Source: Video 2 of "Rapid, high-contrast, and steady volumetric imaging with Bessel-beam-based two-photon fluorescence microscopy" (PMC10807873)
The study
The authors built a two-photon microscope that switches between a Gaussian focus and a Bessel focus, which is elongated in depth (about 37 µm in their volumetric imaging), and used it to image blood vessels in live mouse brain and live transgenic zebrafish.

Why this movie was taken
The same region of zebrafish vessels was filmed as a time series with each focus; Video 1 is the Gaussian series and Video 2 the Bessel series. The fish are Tg(kdrl:EGFP), with EGFP (green) labelling the vascular endothelial cells, treated to block pigment, anaesthetised with tricaine and mounted in 1% agarose. Single panel, 10 frames; the printed clock runs from 0.000 to 6.444 s, about 0.7 s per frame. Scale bar 10 µm according to the matching figure. Each frame is a 2D scan, not a stack.

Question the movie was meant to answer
How do the position, shape and brightness of the labelled vessels compare from frame to frame in a live fish imaged with this focus?

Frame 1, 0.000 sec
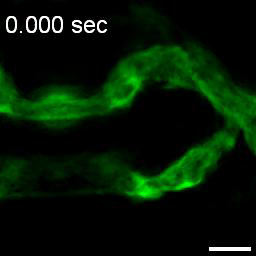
Endothelial cells form a small branching network of vessels here, joined into an arch around a patch of unlabelled tissue. The kdrl promoter drives EGFP in these cells, so the signal shows the vessel lining, while plasma, blood cells and surrounding tissue stay dark. In a live fish the heart pushes blood through such tubes, and the thin endothelium can shift or stretch with each pulse. Tricaine blocks the sodium channels behind nerve firing and so suppresses muscle twitching, but at usual doses the heart keeps beating. The series therefore asks whether the vessels hold their place, shape and brightness over about 6 s despite pulsation and any residual movement or drift.

At time zero the network is continuous and the tubes look open: the segments are about 5 to 10 µm wide, and several have brighter edges flanking a dimmer middle, as expected where the wall is seen side-on. Because the Bessel focus sums signal over depth, near and far walls overlap, so apparent junctions may include crossings. The swelling on the narrow upper segment is probably an endothelial cell body, and the brightest bend on the lower vessel may be thicker or overlapping cells. The wide, dim lower segment probably has a thinner lining or lies off the focal centre. One frame cannot show flow.

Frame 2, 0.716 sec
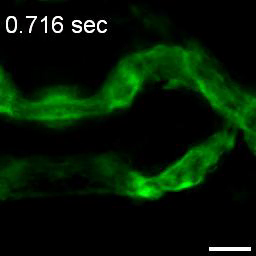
The endothelial network keeps its layout over this 0.7 s: every segment and junction stays in place, and the whole network shifts by less than about 0.1 µm. The differences lie at the crown of the arch and the descending limb. The crown's outer wall brightens while its inner edge dims, and the limb's inner wall stands out more sharply. The thin signal between the tip of the lower vessel and the limb also weakens. The bend where the narrow vessel widens into the arch keeps its darker centre and bright inner wall, and the swelling and the bright lower bend barely change.

EGFP synthesis and turnover are far too slow to explain such differences, so the same labelled walls have probably shifted or flexed slightly, changing how they overlap in projection. Pulsation is a plausible cause: zebrafish embryos at two to three days have been measured at just over two beats per second, with or without tricaine (PMC13498993), so these frames would catch different, undersampled phases. Small tissue movement could look similar, and two frames cannot separate them.

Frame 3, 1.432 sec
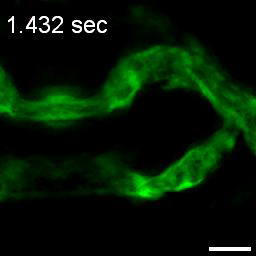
The endothelial network again holds its position: the arch, the lower vessel and their meeting point stay put to about 0.1 µm, with no narrowing or dilation. The wall detail that varies is again on the descending limb, whose inner wall reads as a bright line while its outer half dims locally by roughly a fifth. The limb's average signal and width of about 8 µm do not change, so EGFP has been redistributed in the projection rather than lost. The faint signal between the lower vessel's tip and the limb returns.

The oblique lower vessel has several dark pockets within a mesh of brighter strands, but they were already there at time zero and change no more than scan noise allows. They are probably lumen or thinly spread endothelium seen between thicker cytoplasm; unlabelled blood cells cannot be followed through them.

The swelling on the narrow vessel persists, supporting a fixed cell body, although the faint bands flanking it could be Bessel side-ring excitation rather than extra cytoplasm.

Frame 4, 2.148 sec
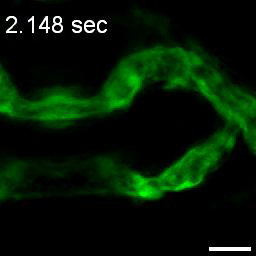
The endothelial network keeps its layout for a third interval. The arch, the narrow vessel with its swelling, and the meeting point with the lower vessel stay within about 0.1 µm, with no lasting dilation, narrowing or drift.

Fine wall detail shifts again at the crown and the limb. The crown's inner edge brightens by about 30%, darker gaps open between brighter strands at the top of the descending limb, and the limb farther down brightens. The bend into the arch and the pockets of the lower vessel stay as they were. Changes this fast do not suit cell migration or remodelling, which take minutes or longer. Small, elastic wall movements confined to the crown and limb are more likely, perhaps pulse-driven, since whole-tissue motion should also have altered the other vessels.

In other in vivo work an elongated focus keeps structures excited through axial motions of several micrometres (PMC7693336), which may help explain why total vessel signal holds while overlap details vary.

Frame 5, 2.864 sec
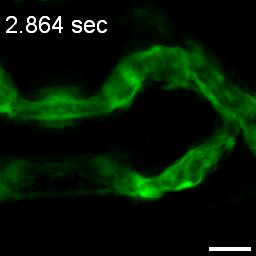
The descending limb now dims along much of its length, losing about 10% of its average EGFP signal in 0.7 s, while the rest of the network stays close to its previous level. Its width holds near 8 µm and its edges stay in place, so it has neither narrowed nor moved aside. The loss is greatest low on the limb, near the lower vessel. At the crown the outer wall brightens by nearly half as the inner edge, bright in the last frame, falls back. The bend into the arch, the lower vessel and its pockets do not change beyond noise.

Endothelial cells cannot lose EGFP this fast. Slight depth movement or tilting of the limb's wall is a likelier cause, and a passing group of unlabelled blood cells absorbing light is another guess. Faulty illumination is unlikely, because vessels sharing the limb's scan lines do not dim as much. A heartbeat could drive it, but these frames show no rhythm.

The narrow vessel is about 4% dimmer than at time zero, too small a fall yet to interpret.

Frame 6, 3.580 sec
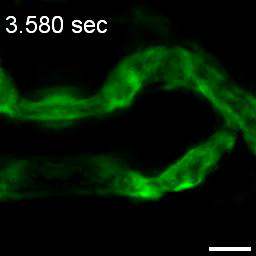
The descending limb stays dim for a second frame, about 9% below its level at 2.148 s, while its width and the place of every segment hold. The dimming is therefore not confined to a single scan. The crown of the arch now loses signal too: its outer wall returns from its bright peak and its inner edge stays weak, so a dim area shows between them, bordered by the oblique strand where arch and limb meet. Part of the limb's inner wall just below that strand stays bright, so the loss is uneven across the vessel.

Thin walls tilting or moving slightly in depth would produce such patchy loss without a change of calibre. Pulse-driven flexing is possible, but the heart rate is unmeasured and a state lasting across two frames gives no sign of a rhythm.

The lower vessel still ends in a bright rounded tip with only faint signal between it and the limb, as in the earlier frames. Thin endothelium may span the gap, and whether the vessels join or merely cross stays unresolved.

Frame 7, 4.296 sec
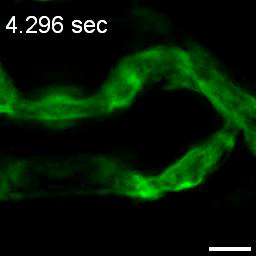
The descending limb recovers its EGFP signal, rising about 9% within one interval to its level before the dimming, while the network keeps its layout and calibre. The dark pockets beside the oblique strand soften into a more even sheet, and the strand itself, where arch and limb meet, brightens by about 40%. The crown's inner edge stays weak.

Full recovery in under a second rules out bleaching or loss of EGFP from these cells as the cause of the dimming. A reversible change in how the limb's walls sit within the elongated focus would explain it better, whether through flexing, tilting or something passing in the blood. The bend into the arch, the oblique lower vessel and the narrow vessel show no matching rise, so the change is local to the crown and limb.

The lower vessel again ends in a bright tip with only faint signal bridging the gap. Thin endothelium may span it, or the vessels may lie at different depths, so a true junction remains unproven.

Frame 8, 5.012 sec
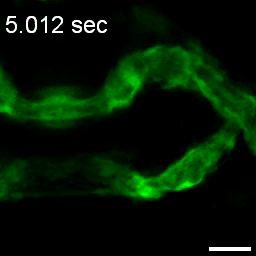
The descending limb dims again by about 10% within a fixed network, and its upper part separates into strands with a darker stripe between them, much as at 2.148 and 3.580 s. Its width still holds near 8 µm. At the crown the inner edge brightens by almost half, as it did at 2.148 s, which frames a dimmer area in the middle of the tube. The bend into the arch and the lower vessel do not change beyond noise.

The limb has now been bright for four frames, dim for two, bright for one and dim again. That is reversible but not a regular alternation, although a pulse sampled every 0.7 s need not look regular. The crown's inner edge and the limb also do not vary together, so the walls probably flex or tilt by different amounts. The crown's dim area may be lumen seen through thinner endothelium.

The narrow vessel and its swelling hold position, but the vessel's signal is now about 6% below time zero and has not recovered as the limb's did. Slow drift in depth or mild bleaching could cause that.

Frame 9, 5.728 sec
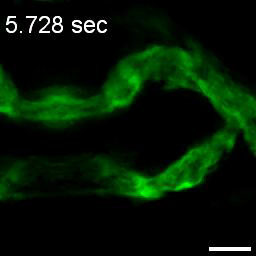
The descending limb brightens once more, regaining about 14% in one interval to reach its highest level so far, while every segment keeps its place and calibre. Strands at the top of the limb merge into a more even sheet, much as at 4.296 s, and the oblique strand between arch and limb brightens with it. The crown's inner edge falls back by about a quarter. A dimming and recovery within about 1.4 s fits passive, elastic movement of thin walls or something carried in the blood, not endothelial cells changing shape or migrating.

The bend into the arch and the oblique lower vessel stay steady, as they have throughout. A uniform sideways shift of the tissue would not readily spare them, but local flexing or slight tilting could, and a pulse remains only a plausible driver.

The faint signal between the lower vessel's tip and the limb is slightly stronger, though still well below the tip itself. The narrow vessel's swelling stays fixed, as expected for a cell body.

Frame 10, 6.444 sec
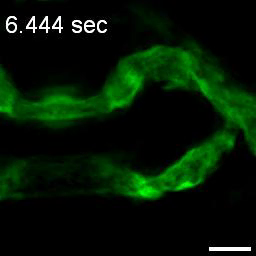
The endothelial network ends the series as it began: over 6.4 s the segments keep their layout to about 0.1 µm. The lower vessel's width varies by less than about 2% and the limb's by less than about 5%. In this last interval the descending limb stays bright, its inner wall sharpens near the crown and the dark pocket at its top fills in. The bend into the arch keeps its darker centre and bright inner wall.

The limb's dim spells were reversible and local, without a measurable change of calibre or a steady rhythm. Slight flexing, tilting or depth movement of its walls is probable, but a pulse, small tissue motion and passing blood cells cannot be separated at this sampling rate.

The narrow vessel behaves differently: its signal has declined slowly to about 8% below time zero, while the arch, limb and lower vessel end within about 3% of their starting level. Slow drift in depth or local bleaching could cause it.

The lower vessel's tip is still separated from the limb by only faint signal, so junction versus crossing stays unresolved.

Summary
Endothelial cells line a branching network of blood vessels, and kdrl-driven EGFP marks these cells rather than the blood. The elongated focus sums near and far walls, so small wall movements can change how they overlap. From 0.000 to 6.444 s the arch, narrow vessel and lower vessel keep their layout to about 0.1 µm, and the oblique lower vessel keeps its width of about 7.9 µm.

Changes beyond scan noise are concentrated in the crown of the arch and the descending limb. The limb loses about 10% of its signal at 2.864, 3.580 and 5.012 s and recovers at 4.296 and 5.728 s, without changing its width of about 8 µm. The crown's inner edge brightens at 2.148 and 5.012 s and its outer wall at 2.864 s. Such changes are too quick for EGFP turnover or cell migration. Thin walls probably flex, tilt or shift slightly in depth, perhaps with the heartbeat, but passing blood cells and small tissue motion remain possible. No regular rhythm appears. The bend into the arch and the lower vessel's pockets look the same throughout, within noise.

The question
The movie answers this well for position and shape, which stay constant: the arch, the narrow vessel's swelling and the lower vessel's bright bend match between 0.000 and 6.444 s. Brightness is steady over the whole field, within about 4%, but not everywhere. The limb varies by about 10% and recovers, and the narrow vessel declines slowly by about 8%. The rest of the arch and the lower vessel end within about 2 to 3% of where they began.

An elongated focus is known to keep structures excited through axial motions of several micrometres (PMC7693336). The movie fits that but cannot prove it, because it contains no depth measurement and its frames undersample a heartbeat. In the companion Gaussian series the mean signal is also steady. That series shows one sideways jump of part of the lower vessel at its 1.432 s frame, of roughly half a micrometre, which has no counterpart here.

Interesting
The descending limb dims and recovers within about a second at constant width. Neighbouring vessels that share its scan lines stay much steadier, which argues against fluctuating illumination. Confidence in the change is high, in its cause low. Imaging at 50 frames per second or more with the heartbeat recorded, then with the heart reversibly stopped, would test for a pulse; labelled blood cells would test for shading.

The wide lower segment stays dim in every frame, then brightens sharply at the bend. In the Gaussian series it is almost invisible, so it probably lies at a different depth, near the end of the elongated focus. Thinner endothelium or lower kdrl promoter activity could add to this. Confidence in the depth explanation is moderate. A z-stack would decide.

The lower vessel's tip stays separated from the limb by faint signal throughout, weakest at 0.716 s. In the Gaussian series the signal tapers toward the limb without a distinct gap, which favours a continuous vessel leaving the focal plane but does not prove it. Confidence is low to moderate. A Gaussian z-stack, with fluorescent dextran injected to trace the lumen, would decide.

